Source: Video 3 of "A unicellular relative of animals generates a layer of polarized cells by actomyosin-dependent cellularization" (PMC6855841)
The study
S. arctica is a unicellular relative of animals. It grows as a walled coenocyte, one cell with many nuclei, which later becomes many separate newborn cells (cellularization). The authors use synchronized cultures, imaging, transcriptomics and inhibitors to study how this happens.

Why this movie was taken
It is part of the basic description of the plasma membrane during cellularization, in live cells with no inhibitor. Cells were grown for about 58 h at 12 °C, then given the lipid dye FM4-64 (10 µM), which labels plasma membrane and is shown in grey. Epifluorescence microscopy. Three panels: left, bright field; centre, fluorescence in a middle section (label missing in the first frame); right, fluorescence in a top view. They appear to show the same coenocyte, with parts of neighbours at the edges. One frame every 5 min; the printed clock runs from 00:00 to 01:30, read as hours:minutes. Scale bar 50 µm. Frames are repeated in the file: about 19 of 81 are distinct.

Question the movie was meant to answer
Where and when does plasma membrane labelling change in a coenocyte during cellularization, and how does the cell's internal organization change with it?

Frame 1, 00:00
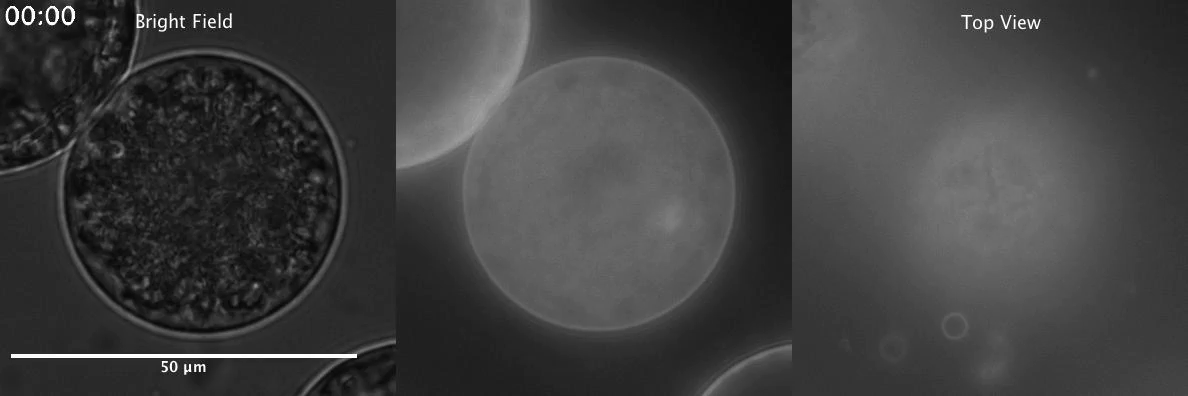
The coenocyte is still a single compartment: one walled cell, about 40 µm across, with many nuclei sharing a cytoplasm. In *S. arctica*, nuclei are known to divide in synchronous rounds without cytokinesis and to space themselves evenly at the cortex (PMC13710129). To become separate cells, the coenocyte must then put plasma membrane around each nucleus with its share of cytoplasm. Animal embryos such as the *Drosophila* blastoderm do this by drawing surface membrane inward between cortical nuclei, with actin and myosin shaping the furrows.

FM4-64 tests when and where that happens here. The dye inserts into the outer leaflet and fluoresces strongly only in membrane, so it should mark the surface, any infolding continuous with it, and endocytosed vesicles. Nuclei carry no marker, but in other FM4-64-stained *S. arctica* they show up as dye-excluded patches (PMC13710129).

At this point the dye marks only a thin, continuous rim beneath or against the wall, with no membrane partitions reaching inward. The diffuse interior signal is probably mostly out-of-focus light, and the single brighter patch may be internalized membrane. The top view shows no cell outlines, only faint dye-poor patches, the clearest three about 3-4 µm wide and 7-9 µm apart, which are probably cortical nuclei. In bright field, coarse refractile bodies crowd the periphery around a finer-grained centre, so the cytoplasm is already radially organized, although its surface is not visibly divided.

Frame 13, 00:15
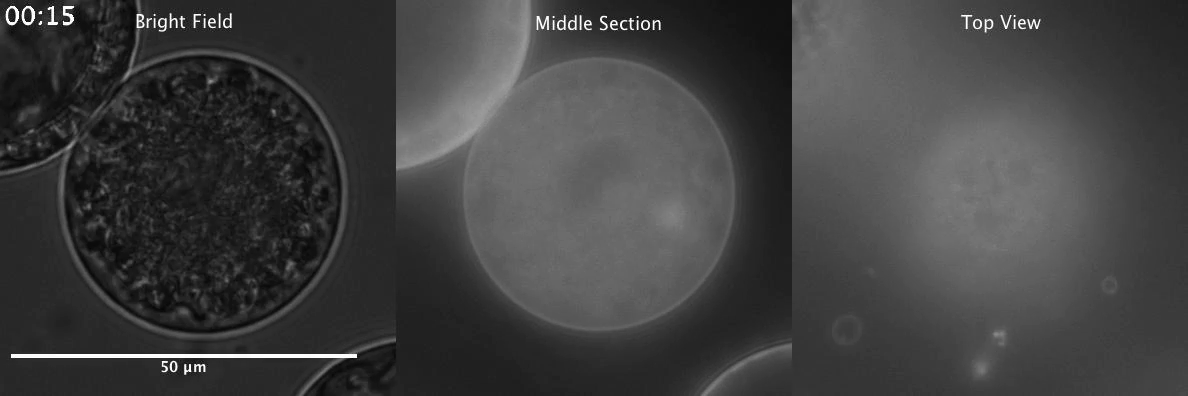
The coenocyte is still undivided, but part of its cortex is already laid out while the rest of the cytoplasm keeps moving. FM4-64 keeps to a smooth, unbroken rim at the surface, with no infolding in the middle section, and the diameter holds steady, so the cell is neither growing measurably nor partitioning yet. The interior signal creeps up and the rim stands out slightly less, perhaps through slow dye uptake.

Inside, the refractile bodies, probably lipid droplets and other organelles, take up a new arrangement every five minutes, yet the coarse outer zone and finer centre persist. The cell is therefore maintaining its radial order while individual contents move, perhaps through cytoskeletal transport, though the movie cannot separate this from passive jostling.

The three main dye-poor patches in the top view behave differently: finer mottling around them changes, but each stays within about 1 µm of its starting place. Such anchoring fits nuclei held at the cortex better than drifting vacuoles. In *S. arctica*, microtubules are known to keep cortical nuclei evenly spaced (PMC13710129), but neither is labelled here.

The bright internal patch also stays put, so it is a lasting structure or a fixed out-of-focus source rather than a passing vesicle. Any cortical actin preparing for cleavage would be invisible to this dye.

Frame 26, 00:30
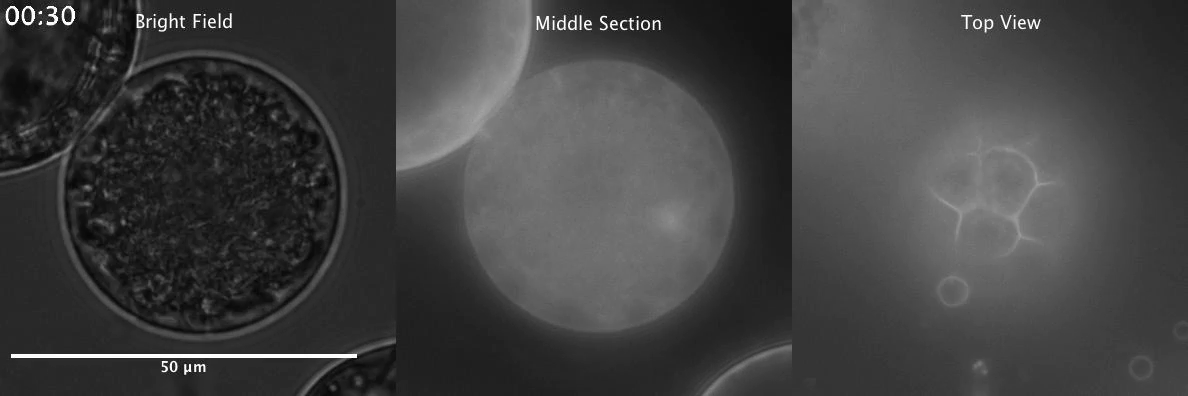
The coenocyte has begun to cellularize: plasma membrane now divides its cortex into territories. In the top view, a faint FM4-64 line borders one dye-poor patch at 00:25. By 00:30, sharp lines meeting at three-way junctions outline compartments roughly 9 µm across, so the pattern emerges within about 5-10 minutes. A small focus shift could sharpen it, but the patches were already resolved at 00:20 without these borders.

The new borders fall between the long-standing dye-poor patches, one patch to a compartment, so the layout was set before any membrane moved. If the patches are nuclei, as is likely, the cell is cutting between them. In *S. arctica*, evenly spaced nuclei and their microtubules are known to place the furrows, while actomyosin and vesicle delivery drive them inward (PMC13710129); this dye shows none of those parts directly.

The middle section agrees. Dye-poor patches alternate with slightly brighter strips beneath the surface, and by 00:30 one or two short furrows stand near the touching neighbour. Most of the circumference is still uncut and the rim is fainter, so division is shallow. Bright field keeps its radial order, without visible cleavage. Border lines that stop short may simply curve out of focus, so complete enclosure is unproven.

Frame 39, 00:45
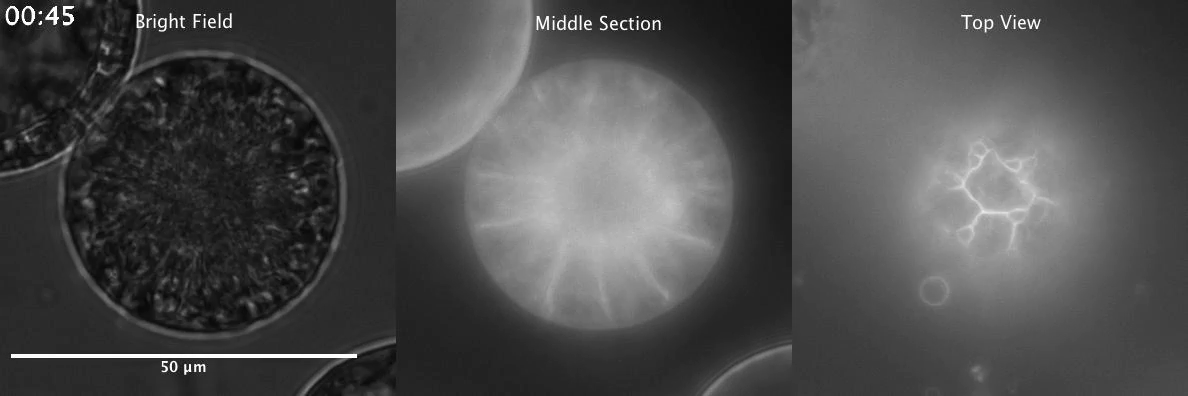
The coenocyte is now driving plasma membrane deep into its interior, cutting the cortex into wedge-shaped columns that probably each hold a nucleus. In the middle section, FM4-64-labelled furrows stand almost all around the circumference at 00:35, reaching about 4 µm inward, then roughly 6-8 µm at 00:40 and 8-12 µm at 00:45. That is about 0.6-0.8 µm per minute, near the 0.5 µm per minute measured in other *S. arctica* coenocytes (PMC13710129), and it confirms that the borders seen from above at 00:30 were shallow invaginations. The furrows deepen along the brighter strips already present between dye-poor patches, so where they go was set in advance.

Because the outer diameter holds while so much membrane is added, vesicle fusion or a stored reservoir must supply it. Golgi-derived vesicles are a good candidate, since blocking Golgi traffic can stop invagination in this species (PMC13710129), with actomyosin working at the tips. The brighter zone around the dim centre may be membrane gathering near the tips, mixed with out-of-focus furrows; the earlier bright patch merges into it. The centre remains undivided.

Bright-field contents now align radially, so the cytoplasm is reorganizing along with the furrows. From above, borders brighten and grow crooked, with small loops at junctions, perhaps where membranes fold or neighbouring compartments pinch.

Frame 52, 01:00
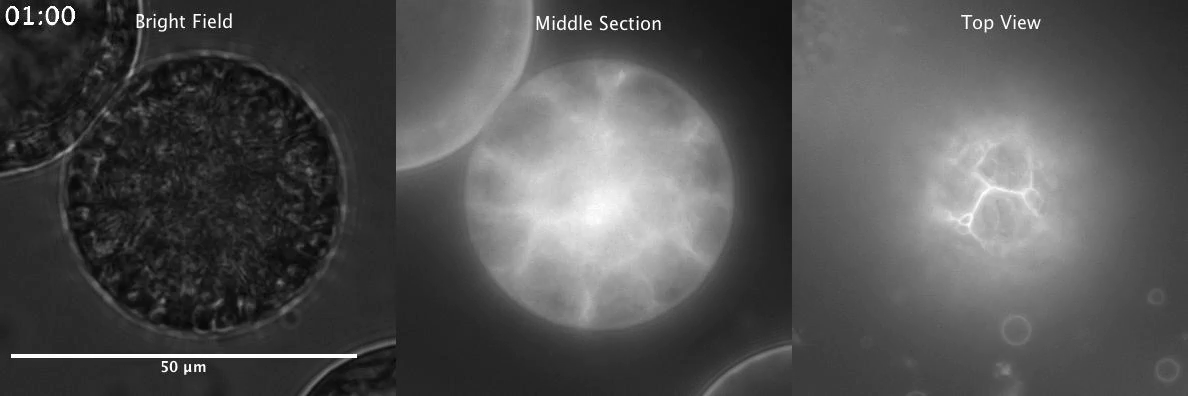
The furrows have cut most of the way toward the middle of the coenocyte, and its straight columns are now rounding up into cell-like units. At 00:50 thin, straight furrows can still be followed about 10-14 µm inward, more than half the radius, into a strong FM4-64 glow that has replaced the dim centre. Membrane is probably converging there, although vesicles or out-of-focus furrows could add to the glow, and no tips are seen to meet. In other *S. arctica* coenocytes the inner ends stay open to shared cytoplasm until late (PMC13710129), so enclosure should not be assumed.

Shape changes follow quickly. By 00:55 some borders curve, and by 01:00 the periphery holds rounded, dye-poor domains roughly 8-10 µm wide, separated by broader, brighter membrane that flares near the rim. This is the fastest reshuffling so far: both views keep little of their pattern from one frame to the next. Cortical tension or weaker contact between neighbours could produce this rounding once membrane encloses most of each unit.

From above, junctions change from frame to frame, so the units are probably shifting against one another, though a change in focal level could contribute. The outer diameter holds, which means this remodelling happens inside the wall. In bright field the radial alignment loosens and the surface line turns uneven, perhaps as the outer ends of the units bulge between furrow mouths.

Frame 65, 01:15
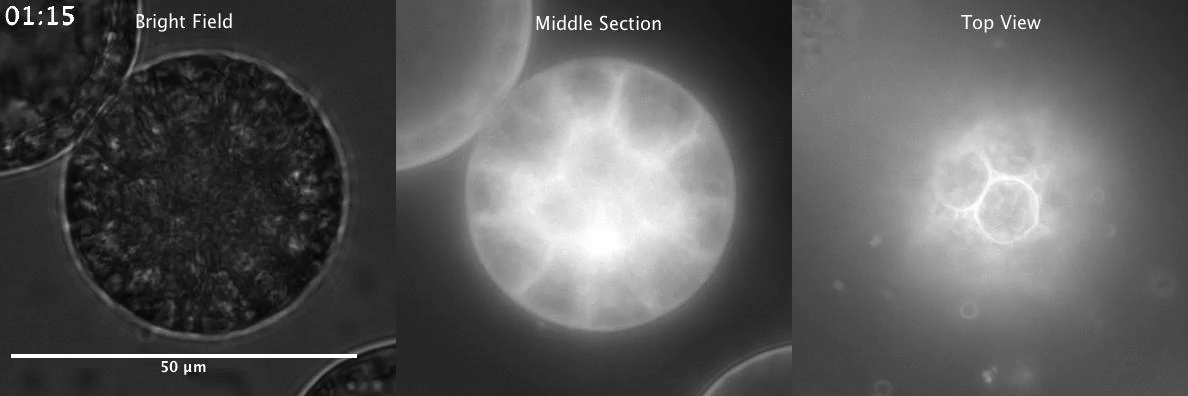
The compartments are rounding up into what look like separate cells. From above, the straight FM4-64 contacts that still join the units at 01:05, when one already has a curved free edge, give way by 01:10 to a complete ring about 9 µm across, and by 01:15 a second rounded unit presses against it. Closed outlines strengthen the case for enclosure, though only in this plane; if focus shifted, it could exaggerate how abruptly this happens. The change probably corresponds to "Flip", the abrupt end of cellularization in which cells of the closed layer detach from one another, which in other *S. arctica* follows the first furrows by 30-60 minutes (PMC13710129). Here the rounding falls about 25-45 minutes after the first borders. Loss of adhesion or rising cortical tension would turn flattened contacts into curved ones; neither is measured.

In the middle section, rounded, dye-poor domains also appear inside the peripheral ring from 01:05 and change position, so units may be moving inward from the cortex. Blur from cells above or below could look similar. Either way, the centre is no longer a simple meeting point for furrows. FM4-64 signal steps up by 01:15 while the neighbouring coenocyte hardly changes, so the rise belongs to this cell: stacked membranes, perhaps with dye entering new gaps between cells.

The wall's diameter holds, so the units rearrange within a fixed space, and by 01:15 the pattern changes much less between frames. Bright-field contents gather into scattered clusters, as expected if each unit now carries its own organelles.

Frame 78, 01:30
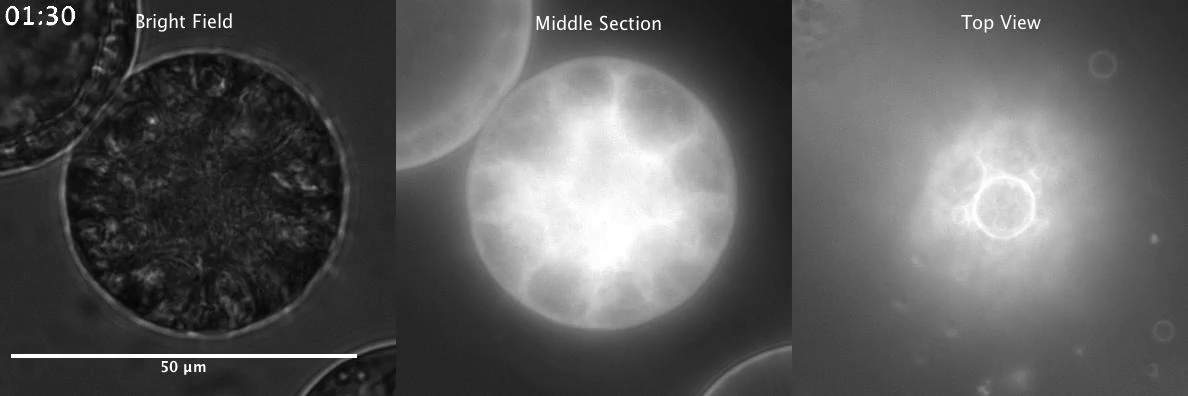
The newborn cells, as they now appear to be, are settling into place inside an intact wall. The upheaval of furrowing and separation is over: from 01:20 the pattern in both FM4-64 views barely changes between frames, and bright-field contents, which had been reshuffling completely, now partly keep their arrangement. The remaining change is slow rounding, as peripheral domains in the middle section keep full, curved edges and FM4-64-rich wedges fill the gaps between them. Curved outlines also appear near the rim in bright field, so cell shape no longer depends on the dye alone. Cortical tension, with looser adhesion between neighbours, probably maintains this, although adhesion is not measured here.

From above, one closed ring about 9 µm across persists to 01:30, suggesting a stable, fully bounded cell. Its neighbour fades, probably by shifting out of focus.

The inner domains stay roughly in place, then blur into the growing central glow, part of which is now too bright for the display to resolve, so my suggestion that units move inward gains no support. That glow probably combines stacked membrane, trapped dye and vesicles, leaving the central organization unresolved. The wall neither expands nor opens, so the movie ends with cellularization apparently complete or nearly so, before any release.

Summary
The coenocyte becomes many cells by extending plasma membrane inward from its surface, inside a wall whose diameter stays near 40 µm. From 00:00 to 00:20, FM4-64 marks only a smooth rim, and the cytoplasm is one radially ordered compartment. Dye-poor patches at the cortex, probably nuclei, already hold fixed places 7-9 µm apart while other contents churn. At 00:25-00:30, borders appear between these patches and join into a network of compartments about 9 µm across. From 00:35 to 00:45, furrows deepen almost together around the circumference, at roughly 0.6-0.8 µm per minute, and bright-field contents align with them. By 00:50 labelling fills the centre. From 00:55 the straight-sided columns become rounded units, and by 01:10 a closed ring about 9 µm across appears from above. From 01:20 the cells settle, without release.

Furrowing therefore comes first and rounding second. The rounding probably corresponds to Flip, when cells of the closed layer detach from one another (PMC13710129). In *S. arctica*, actomyosin and Golgi-derived vesicles are known to drive the furrows, and microtubules to space the nuclei that place them (PMC13710129). Each unit probably receives a nucleus, but neither actin nor nuclei are labelled here.

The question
The movie answers this partly. It is clear about where and when labelling first changes: at the cortex at 00:25-00:30 (top view), then inward along radial furrows, mainly from 00:35 to 00:45 (middle section), with strong central labelling from 00:50. Internal organization changes from a coarse periphery around a finer centre, to radial alignment at 00:45, through rapid reshuffling at 00:50-01:05, to clusters and curved outlines by 01:15-01:30.

It does not show how the inner ends close, whether every unit is sealed, or what occupies the centre. Visible furrows can be followed only about 10-14 µm of a 20 µm radius. Out-of-focus fluorescence hides the rest, and the bright centre could be stacked membrane, vesicles or dye in a space between cells.

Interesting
1. *Pattern before membrane.* The dye-poor patches hold their places before any border forms, and the borders fall between them. By 00:20-00:25 the brighter strips between patches beneath the surface already mark where furrows stand at 00:35. The cortex is therefore laid out before it is cut, probably by nuclei. Confidence: moderate to high for the order, moderate for nuclear identity. Test: a live nuclear marker with FM4-64; in other work, displacing nuclei or removing microtubules disturbs furrow spacing (PMC13710129).

2. *Membrane supply.* Assuming tightly packed, tapering columns 9 µm wide and 8-12 µm deep, the furrows require about three to four times the original surface area within about 15-20 minutes, without shrinkage. This suggests stored or rapidly delivered membrane. High-dose brefeldin interferes with or blocks cellularization, but whether a cortical reservoir exists is unknown (PMC13710129). Confidence: moderate; the geometry is assumed. Test: electron microscopy of the cortex before onset, and dye pulse-chase.

3. *Timing within each coenocyte.* Furrows start nearly together around one coenocyte, while the touching neighbour shows no comparable furrows. This points to a trigger within each coenocyte, and a threshold nuclear density at the cortex is reported for this species (PMC13710129). Confidence: moderate, as the neighbour is only partly visible and may be at another stage. Test: image many coenocytes with nuclear and membrane markers.

4. *Crooked borders before rounding.* At 00:45 borders form small loops, and by 01:15 outlines are mostly smooth, with small loops left at one junction. Excess membrane may be taken up as cortical tension rises or adhesion loosens. Confidence: low; focus changes contribute. Test: confocal stacks with an actin marker, laser cutting of borders, and late addition of myosin inhibitor.

